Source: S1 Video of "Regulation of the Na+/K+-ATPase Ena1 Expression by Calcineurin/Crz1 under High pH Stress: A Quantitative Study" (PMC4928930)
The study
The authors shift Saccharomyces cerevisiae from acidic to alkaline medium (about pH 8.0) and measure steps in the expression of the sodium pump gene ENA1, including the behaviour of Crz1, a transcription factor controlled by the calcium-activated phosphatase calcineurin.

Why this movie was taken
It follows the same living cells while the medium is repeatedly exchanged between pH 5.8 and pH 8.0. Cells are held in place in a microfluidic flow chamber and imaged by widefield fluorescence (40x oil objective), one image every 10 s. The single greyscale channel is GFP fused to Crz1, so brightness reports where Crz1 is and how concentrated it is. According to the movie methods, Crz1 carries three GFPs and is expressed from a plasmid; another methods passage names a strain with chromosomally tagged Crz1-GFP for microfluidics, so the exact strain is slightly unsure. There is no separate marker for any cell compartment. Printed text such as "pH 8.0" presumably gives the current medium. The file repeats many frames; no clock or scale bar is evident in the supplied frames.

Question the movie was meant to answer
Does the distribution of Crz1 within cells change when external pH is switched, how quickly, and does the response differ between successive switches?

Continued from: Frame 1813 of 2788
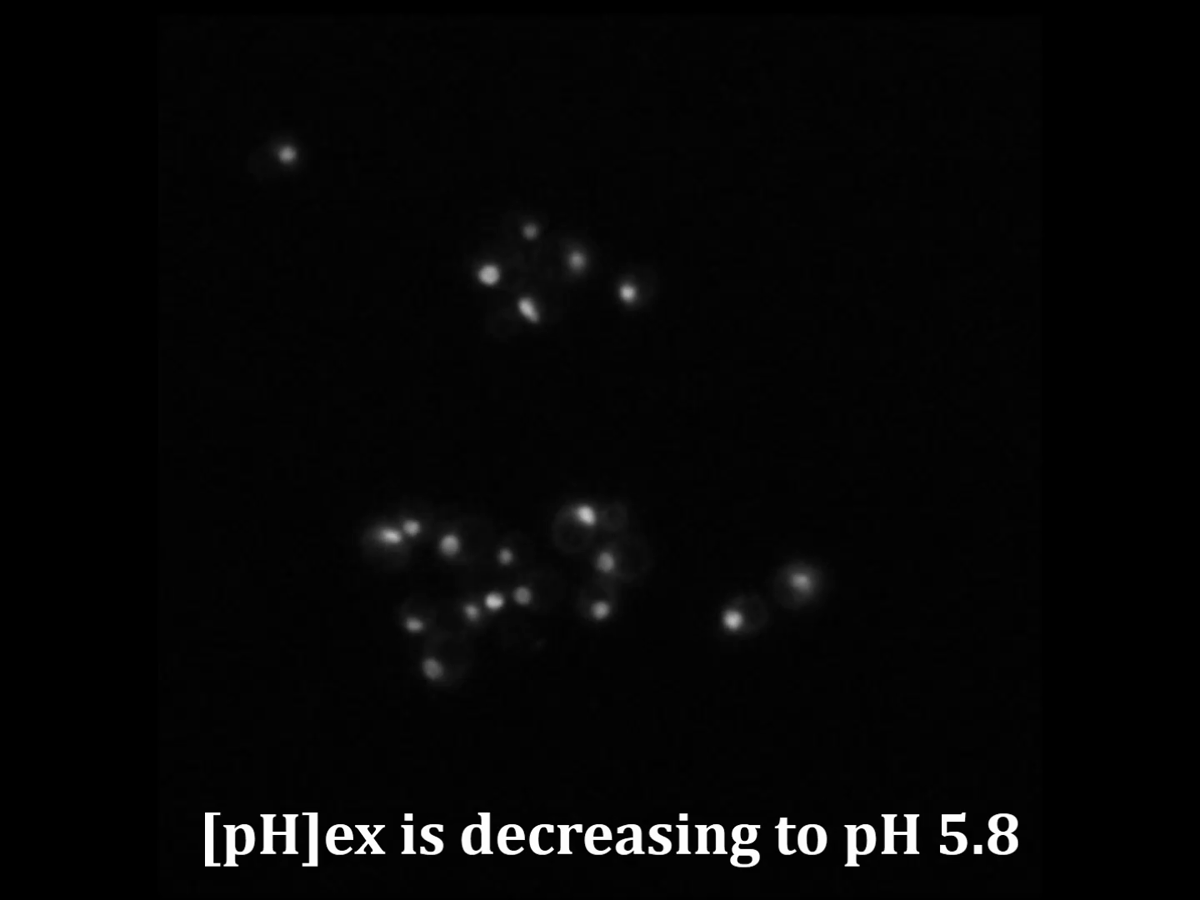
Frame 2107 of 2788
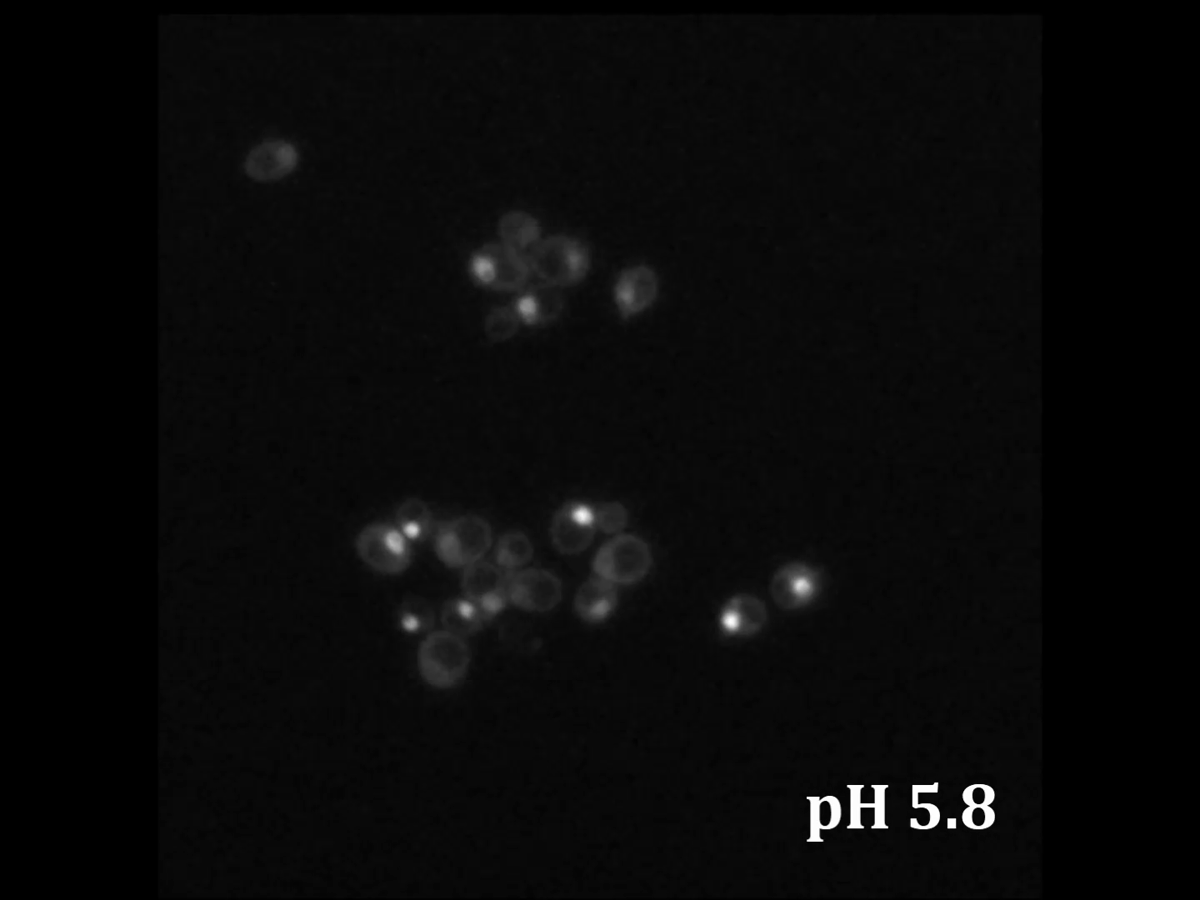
The yeast return Crz1 to the cytoplasm for a second time, but unevenly: kinases and Msn5 have probably overtaken calcineurin in many cells and not in others. After a lag, cytoplasmic Crz1-GFP refills around the vacuoles while foci fade. The lowest lower-cluster cell clears early, the vacuole-rich cell at that cluster's right edge soon after, and the lone cell beyond the upper cluster only near the end. Display scaling may add to the cytoplasmic rise, but not to the loss of foci.

This release is slower than the first. By the end, about 33 images after the acid label, some 13 of 22 cells still have a clear focus; at the same delay in the first return only five did. Two upper-cluster cells keep foci where all had cleared, as do several in the lower cluster. Residual calcium signalling or slower rephosphorylation could delay export. Repeated imaging is another candidate, because blue light can hold Crz1 in nuclei through calcineurin (PMC3546054), and focus could add to the difference.

The early-patch cell again retains its focus. Its neighbour, which cleared last time, instead gains a brighter, more compact one; delayed import is possible, though refocusing may contribute. The suspected bud again refills beside a persistent nucleus, so Crz1 can return there before its partner clears.

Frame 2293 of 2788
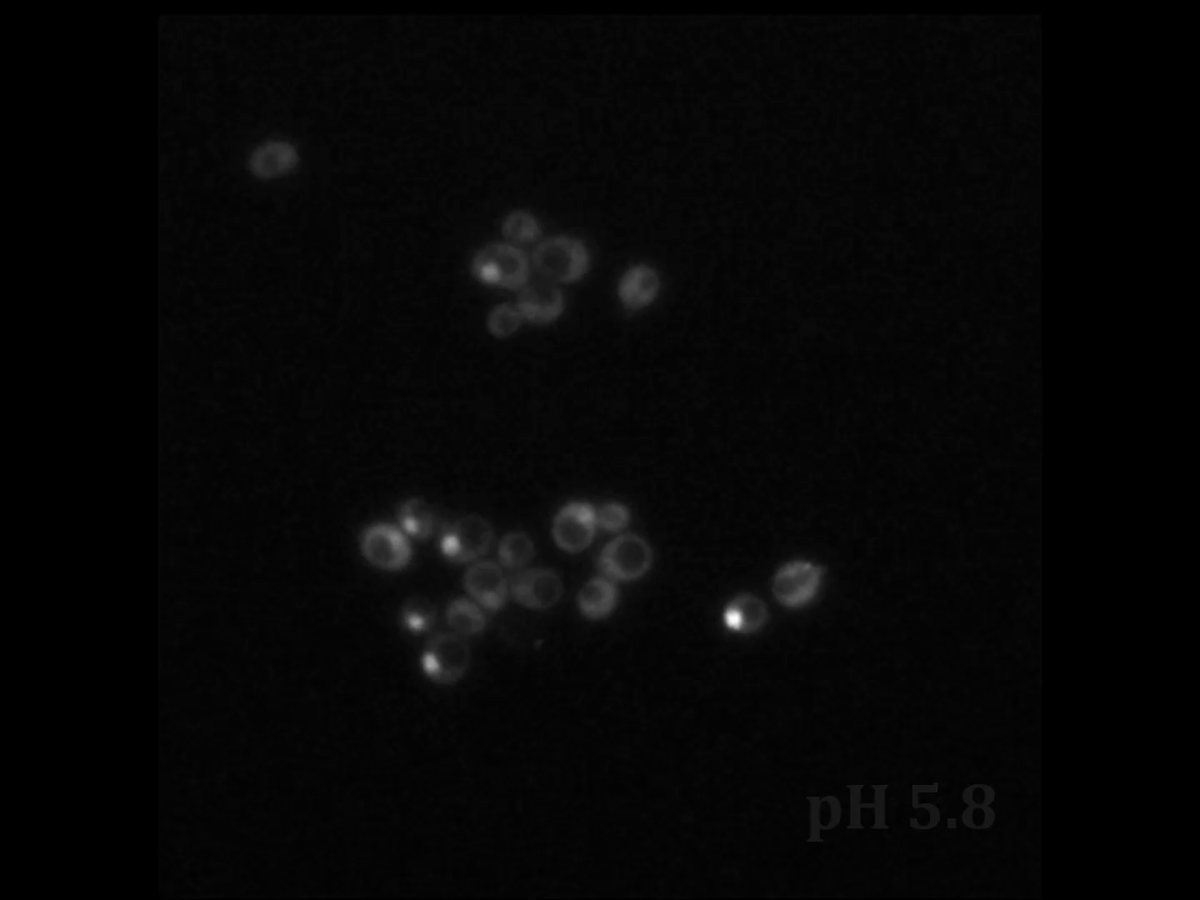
Most of these yeast finish exporting Crz1 for the second time, which suggests that many foci remaining in my previous view marked slow export rather than lasting retention. The release stays gradual: both upper-cluster foci and the bright nucleus beside the suspected bud dim, and their cytoplasm refills. Yet about six of 22 cells still have a clear focus shortly before the pH 5.8 label fades, against four at a similar stage of the first return. They include the early-patch cell, its neighbour and three small or central lower-cluster cells. Persistent calcium signalling, slow rephosphorylation or accumulated light stress could hold Crz1 there.

The last image of the interval, shown as the label fades, is not the next state of these cells. It nearly reproduces an image from the start of the second alkaline exposure, with the same foci, vacuole shapes and cell positions, so it was probably inserted out of order. In it the early-patch cell's neighbour looks diffuse and the lowest lower-cluster cell and one upper-cluster cell carry a focus. None of this should be read as sudden export, a Crz1 burst or early import. The preceding images give the true state: mostly diffuse cells, with the neighbour still bright and nuclear.

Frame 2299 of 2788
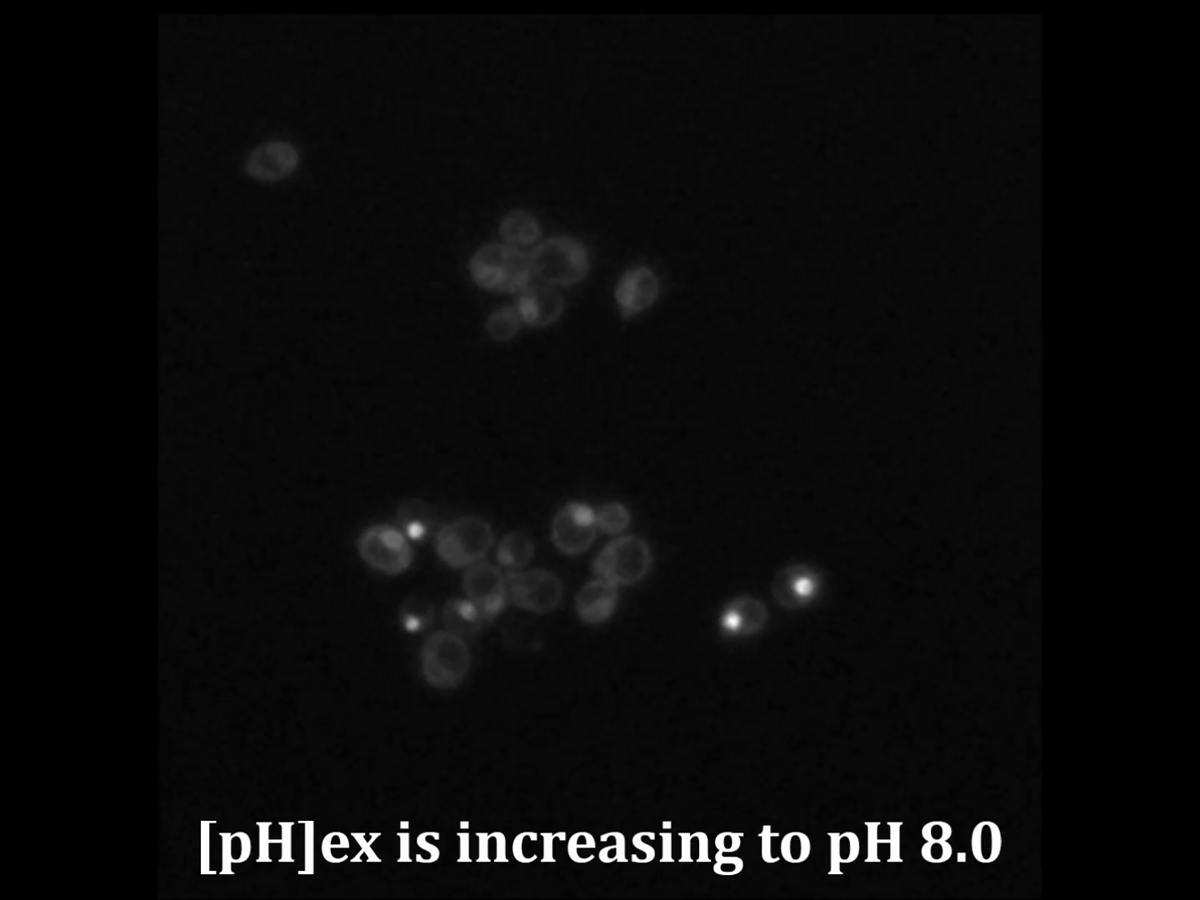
The yeast have not begun to import Crz1 as the label announces the third rise to pH 8.0. Most cells remain largely diffuse, and about six still hold the foci left over from slow export, including the early-patch cell and its very bright neighbour. Calcineurin is probably low in the majority and still active in those few, although a nuclear marker would be needed to exclude aggregates.

The apparent exchange of foci here is not biological. The out-of-order image at the end of the last interval gives way to the true sequence, and every changed cell returns to how it looked just before that image. The lowest lower-cluster cell is diffuse again, and the neighbour is again bright and nuclear. Neither cell therefore shows a rapid burst, import or export. A response would need calcium entry, dephosphorylation and import first, so its absence at the announcement is expected. The retained foci do mean that this third exposure starts with more nuclei already loaded than the first.

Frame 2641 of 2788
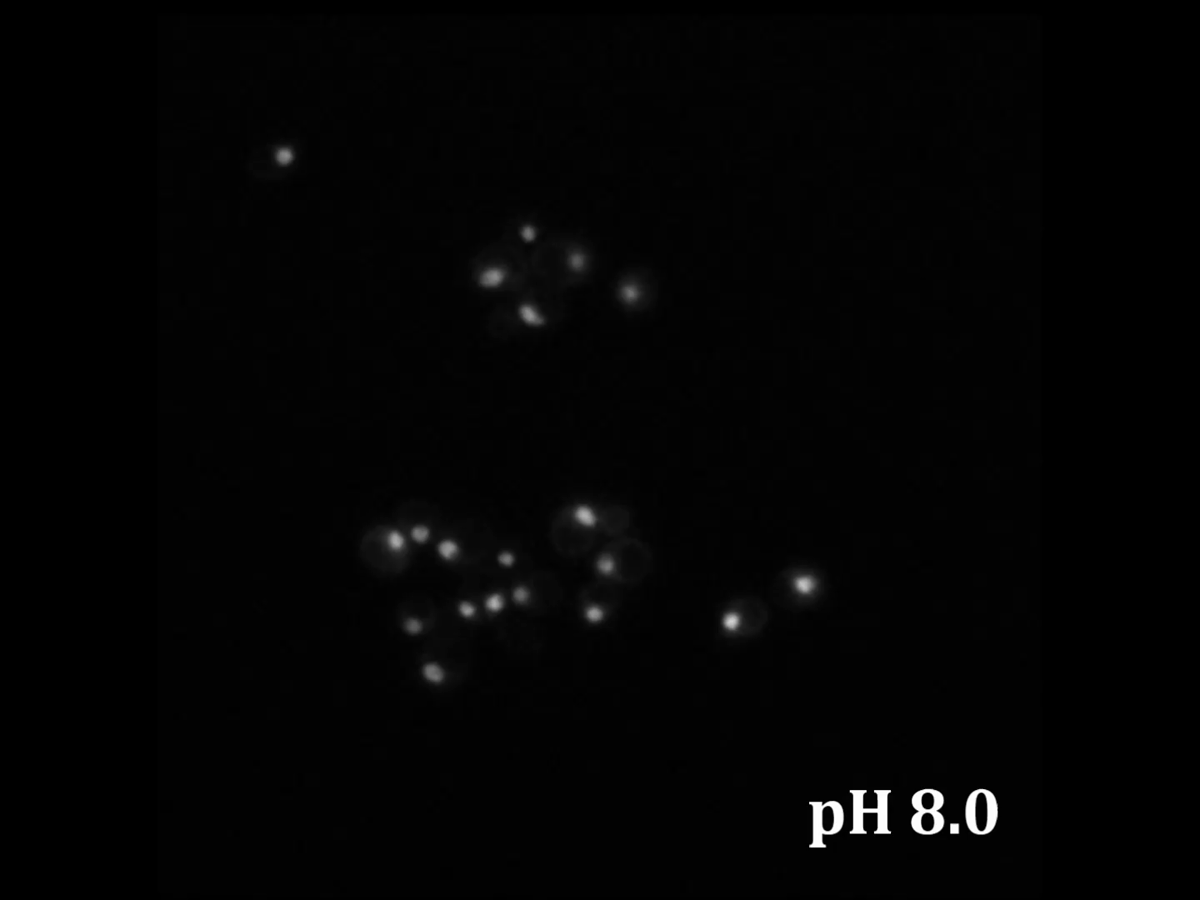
The yeast respond to a third alkaline exposure with near-complete Crz1 import, so neither calcineurin signalling nor the import machinery shows clear desensitisation. Foci build gradually: small central lower-cluster cells strengthen early, the lone cell beyond the upper cluster follows, and several large vacuole-rich cells in both clusters form compact foci later. Cytoplasm empties as these foci grow, then the pattern approaches a plateau. About 18 images after the label some 20 of 22 cells have a clear focus, as quick as the second response and quicker than the first. Six nuclei were already loaded, but most of the gain is new. The stagger probably reflects differences in calcium entry or buffering.

The early-patch cell's neighbour was nuclear before the switch and stays so, so this exposure cannot test whether its import still lags. Foci already bright at the start, especially a small one at the lower cluster's left, dim later without their cytoplasm refilling. Bleaching, focus or display scaling explains this better than export.

The suspected bud drains again as its partner's nucleus brightens. A small cell at the bottom of the upper cluster also drains beside a focus, so it may be another bud, although no neck is resolved.

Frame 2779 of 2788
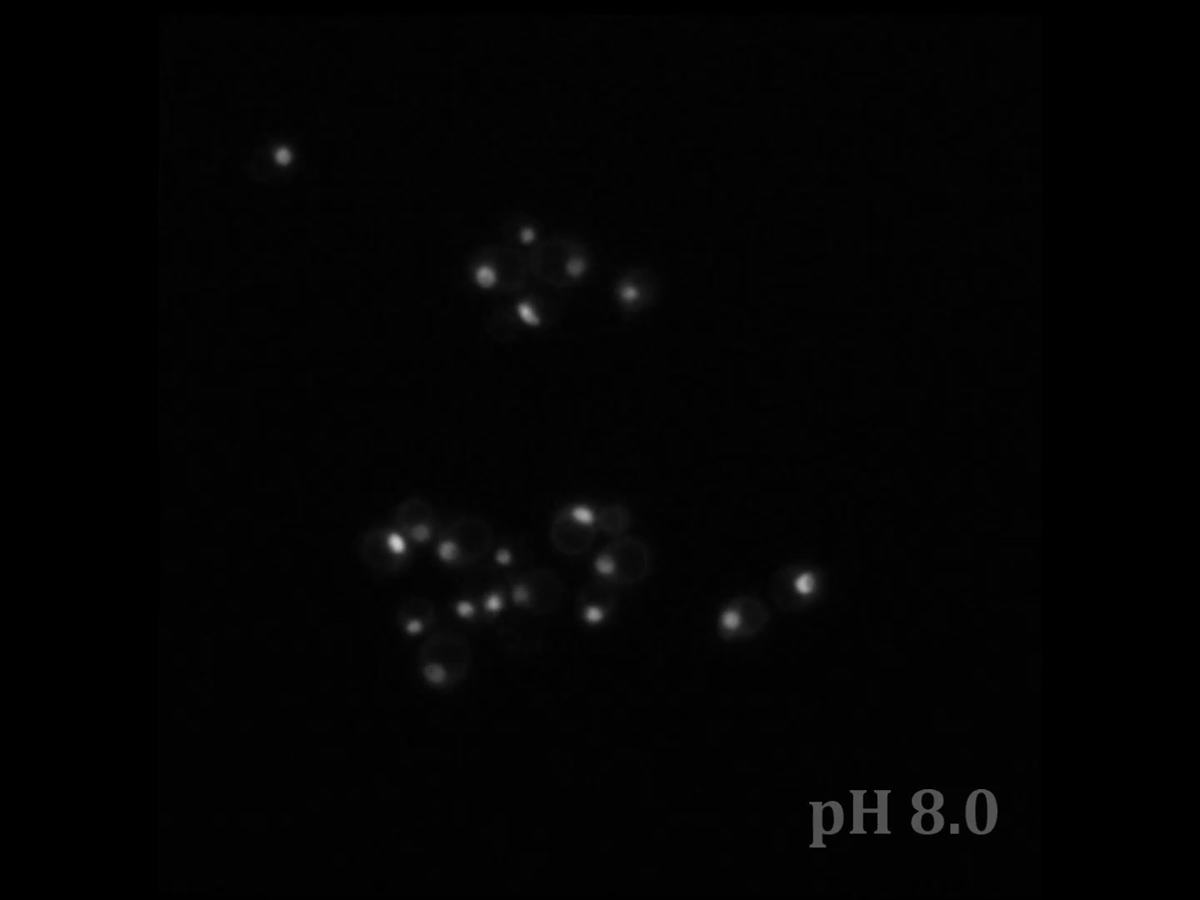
The yeast keep Crz1 in their nuclei to the end of the third alkaline exposure, so calcineurin probably still outweighs the kinases and Msn5 export. Every clear focus persists. Several dim slowly, including the lowest lower-cluster cell's and one of the two in the early-patch pair, which also broadens; bleaching or focus drift could account for most of this.

As the pH 8.0 label fades, thin cytoplasmic rims appear around vacuoles in several cells, most clearly in that lowest cell. This could be modest Crz1 export as calcium signalling adapts, but the leftmost lower-cluster focus sharpens in the same step and the other focus of the pair changes shape, so a new focal plane is likelier than coordinated release.

The suspected buds remain without foci. Across the movie, Crz1 enters nuclei in most cells at each alkaline exposure, sooner after the label in the second and third than in the first, and without loss of completeness. It leaves most cells after both acid returns, but more slowly the second time. Priming by earlier exposure could explain both trends, though accumulated light or focus could contribute. No third return is shown yet.

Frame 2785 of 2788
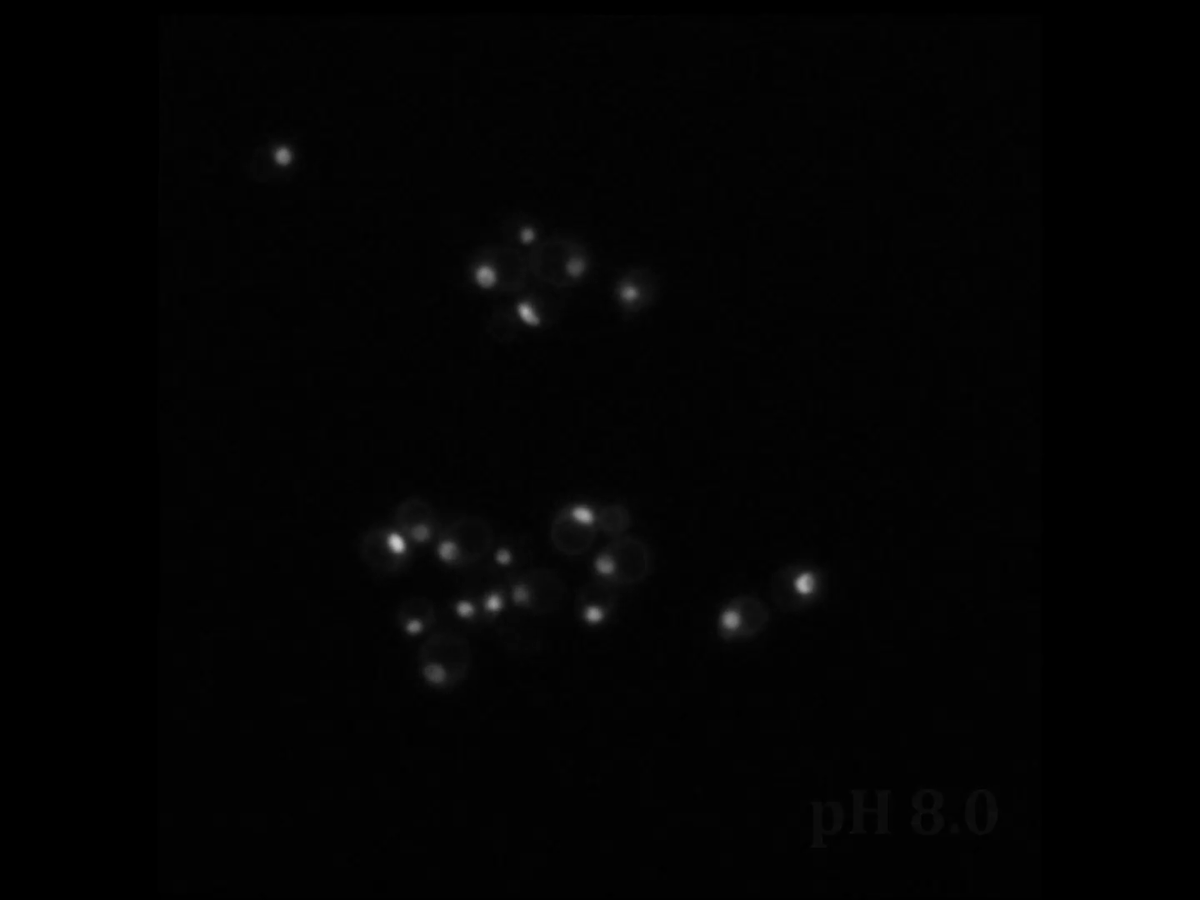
The yeast still hold Crz1 in their nuclei, with no visible change as the pH 8.0 label fades almost completely. Every focus keeps its brightness and shape, including both in the early-patch pair. The thin cytoplasmic rims, clearest in the lowest lower-cluster cell, neither brighten nor spread, so they give no further support for export, and the suspected buds gain no foci.

This could mean that import and export remain balanced with most Crz1 nuclear, as expected while calcineurin stays active, but these may simply be repeats of one image, so the stillness is weak evidence for that balance. The fading label does not show that acidic medium has returned. The movie therefore all but ends with the third response still in place: it supports repeated Crz1 entry, but leaves open whether the cells would release Crz1 a third time.

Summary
These yeast repeatedly move Crz1-GFP between cytoplasm and nucleus as medium pH changes. From other work, alkaline medium triggers calcium entry; calcineurin then dephosphorylates Crz1 for Nmd5-driven import, while kinases and Msn5 return it to the cytoplasm. The movie shows only Crz1, not these steps, and nuclei are inferred from compact foci.

At pH 5.8, Crz1 is cytoplasmic in nearly every cell (frames 91–307). During the first pH 8.0 exposure (label from 311), foci emerge near 466, and cytoplasm is largely emptied by 805. After acid returns (label at 811), nuclei stay full at first, cytoplasm begins refilling by 871, and all but about five of 22 cells have cleared by 1147. A second import (label at 1326) is well under way by 1489 and near-complete by 1807. The second release (label at 1811) is slower: 13 cells keep a focus at 2107 and about six at 2281. A third import (label at 2296) is near-complete by 2641 and holds to 2785. No third release is shown. The image at 2286–2295 nearly duplicates one from about 1411 and is probably out of order.

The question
The movie answers this largely. Crz1 distribution follows external pH: cytoplasmic at 91, nuclear at 805, largely cytoplasmic at 1147, nuclear at 1807, mostly cytoplasmic at 2281 and nuclear again at 2641–2785. Opposite changes in focus and cytoplasm within single cells support relocation.

Each image is held for about nine file frames. If every 10 s image is shown once, the typical cell reaches a clear focus about 4 min after the first label and about 3 min after the second and third. Its focus falls back through the same level about 3.7 min after the first acid label and 4.8 min after the second. These times run from the printed label; actual arrival of the medium is not shown.

Successive imports are equally complete, without desensitisation, but the later two are faster. About 18 images after the label, 3, 19 and 20 of 22 cells have a clear focus, from 1, 4 and 6 at the label itself. The second release is slower: about 33 images after its label 13 cells keep a focus, against five in the first. This is one field, and focus changes, including a step at 516, limit precision.

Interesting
1. Earlier exposure seems to prime import and slow release. Residual calcium, partly dephosphorylated Crz1 or accumulated light stress could explain this; blue light alone can hold Crz1 in nuclei through calcineurin (PMC3546054). The trend is clear here, its cause is not. Constant-pH controls under the same illumination, with a calcium reporter, would separate them.

2. One cell carries a bright patch before alkalinity and a focus through both acid periods. It could have persistent calcineurin signalling, damage or an aggregate. A nuclear marker, viability dye and the calcineurin inhibitor FK506 would help separate these. Its neighbour lags in the first two imports and clears after the first, but stays nuclear through the second acid period and into the third exposure. Cells in the same flow can therefore differ, though focus contributes; Z-stacks with a nuclear marker would test it.

3. Small cells touching larger ones, at the top of the lower cluster and the bottom of the upper one, drain without gaining foci, and the first refills in acid. They may be buds sharing Crz1 with the mother's nucleus through the neck. I am moderately confident; hidden nuclei remain possible. A septin marker and photobleaching one compartment would test the connection.

